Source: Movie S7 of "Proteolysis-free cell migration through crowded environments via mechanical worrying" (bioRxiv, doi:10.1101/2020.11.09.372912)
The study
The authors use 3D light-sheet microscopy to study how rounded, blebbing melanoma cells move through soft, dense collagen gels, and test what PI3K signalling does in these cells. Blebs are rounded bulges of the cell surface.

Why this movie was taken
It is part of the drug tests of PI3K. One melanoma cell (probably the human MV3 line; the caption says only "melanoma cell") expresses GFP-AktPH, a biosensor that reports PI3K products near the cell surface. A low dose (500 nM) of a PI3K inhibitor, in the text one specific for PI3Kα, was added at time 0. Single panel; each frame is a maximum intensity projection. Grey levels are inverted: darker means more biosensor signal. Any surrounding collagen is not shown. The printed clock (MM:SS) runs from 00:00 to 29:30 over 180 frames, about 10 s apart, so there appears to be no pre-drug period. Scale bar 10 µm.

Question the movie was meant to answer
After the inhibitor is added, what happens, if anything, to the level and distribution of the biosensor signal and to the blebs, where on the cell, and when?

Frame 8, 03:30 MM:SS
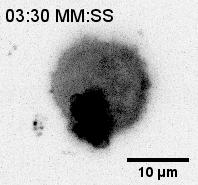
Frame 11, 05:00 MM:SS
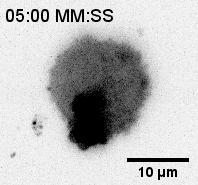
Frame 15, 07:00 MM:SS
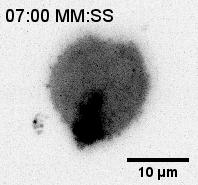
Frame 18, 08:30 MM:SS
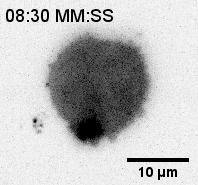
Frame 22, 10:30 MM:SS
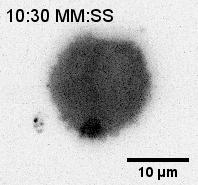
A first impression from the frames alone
The PI3K-product domain is lost by its edge retreating toward the tip, after a lag, before the remaining cap itself fades. The frames show a saturated domain that keeps nearly its full area to 05:00. It then narrows and pinches, loses its inner half largely in place between 07:00 and 08:30, and leaves a compact cap that turns mottled only from about 10:00. Lowering synthesis evenly in a passive pool should dim the whole domain together. A self-reinforcing domain (PIP3-Rac-PI3K feedback or mutual exclusion with PTEN, known from other cells) could instead retreat at its boundary and collapse piecewise below a threshold. A graded pool hidden by saturation would give a similar retreat by simple thresholding, so bistability is a guess. The abrupt inner-lobe loss (about a minute) against the slower tip loss (about three) is the part least expected from one uniform decay rate.

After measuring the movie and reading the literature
PI3K patch retreat may be a display effect
In the one melanoma cell filmed, a PI3K inhibitor makes the patch of PI3K signal vanish part by part after about five minutes, but because the display is saturated the film cannot separate a self-reinforcing patch breaking up from a patch of uneven brightness fading on one shared time course.

The question is whether the PI3K-product domain of this melanoma cell comes apart at its boundary, as a self-reinforcing domain might, or fades on one time course once synthesis is inhibited. The decisive test, local decay in unclipped 3D data from several cells, cannot be run here; everything below is one cell and one event.

What is seen. The polar domain stays black for about five minutes, its inner lobe disappears between 7:00 and 8:30, and a cap at the bleb-bearing tip lasts until about 12 min. The inner lobe crosses most of the visible range in 0.93 min, the cap in 2.9 min. But the main event is not a travelling edge. The inner lobe dims in place with its outline still visible, its edge position jumps, and the cap then dims in place too.

The display could make this from an ordinary fade. The domain is clipped at grey 0, and the bright cell body under the projection leaves only about a 1.3-fold window. Weaker patches elsewhere go first. In a thin slab of what looks like the same cell the signal is uneven.

I asked whether one shared time course is enough. With the measured rise of free sensor in the body, and cap pixels away from the withdrawing cell edge, it is: simulated tempos 0.95 and 2.35 min, observed 0.93 and 2.36. This was one of six variants. With edge pixels included, or with another body curve, the shared course fails, and separate courses fit better, slightly so on held-out pixels too. So the tempo difference may be real. I put a shared course at 60%, true regional differences at 30%, and bistability within that at about 12%. Spontaneous lobe turnover, seen in one untreated cell, takes the rest.

The lag is better supported. Body signal, which is not clipped, is flat to about 5 min and then rises. Against a simple delay, side patches already fade during that time. Slow drug arrival would suffice; cause untested.

The paper reports only a rapid decrease. Its Fig. S9b, from a different cell, already plots a delayed and stepped fall in polarization. Fig. 4 and Fig. S8 add no time course of loss. Bistable PIP3 domains under PI3K inhibition are established in Dictyostelium with PTEN imaging and dose steps (PMC6203803). What this movie adds is an order and tempo of loss in one melanoma cell, largely shaped by display saturation.

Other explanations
R1. Regions truly clear at different rates (any cause, e.g. PTEN, curvature, PI3K supply): about 30%, within which a self-reinforcing or bistable domain is about 12%. For: the failed variants, held-out and same-midpoint results above; body rise is steepest (7.0 grey/min) when the inner lobe goes. Against: tempo difference disappears with edge-free cap pixels and left/upper body correction; no steady moving edge. No PTEN, Rac or dose data, so bistability itself is untested.
R2. Spontaneous sub-lobe turnover coinciding with the drug: about 10%. For: in untreated Movie 5 the right-lobe red area went 10239>4342 and 9646>2995 between successive samples, 1 cell, colour-map threshold, no clock. Against: no return of the domain in 89 min (overview sheets).
R3. Tip withdrawal (about 146>139 px) blurring edge pixels: a likely contributor to slow cap durations, since removing edge pixels changes the result; not sufficient alone.
R4. Drift, splice or focus jump: rejected for this window. The only jump in frame difference is frames 58-60; debris stays within about 2 px from frame 8.

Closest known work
Nearest: PMC6203803 (Matsuoka & Ueda 2018), opened, passages read. Same: PI3K inhibitor (LY294002), PH reporter, local PIP3 domains, clearance within 3 min at 40 uM, local bimodality, domains expanding as inhibitor is diluted. Differs: Dictyostelium, with PTEN imaging and dose steps that demonstrate bistability. Left as new here: only the order and tempo of loss in one human melanoma cell, cause unknown.
PMC3199247 (2011), opened, passages read: Dictyostelium PIP3 territories shrink and expand at wave borders, PTEN entering from the border. Same: border-led loss. Differs: spontaneous waves, no drug-induced loss.
PMC13364714 (2026), opened, passages read: A375M2 leader blebs, Akt-PH-GFP high at the bleb base; wortmannin reduces leader blebs. Differs: no time-resolved domain loss in the passages read.
Abstract only: PMC6432713, PMC11079865, PMC8479871.

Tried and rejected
Shared exponential with fixed late floors: rms 8.63 against 8.11 for local rates. 
Shared free course with fixed floors: failed the same-midpoint test, inner 0.9 vs outer 2.5 min observed (p=4e-5, superpixels not independent), 1.7 and 2.3 simulated.
My first draft said a shared course with rising body signal sufficed, from mean curves alone. Re-testing with durations, held-out pixels and a positive control showed this holds in only 1 of 6 variants, so the claim was narrowed.
Recovering clipped values from noise gave no usable range.
Bistability, dose threshold and PTEN/Rac involvement: no data.

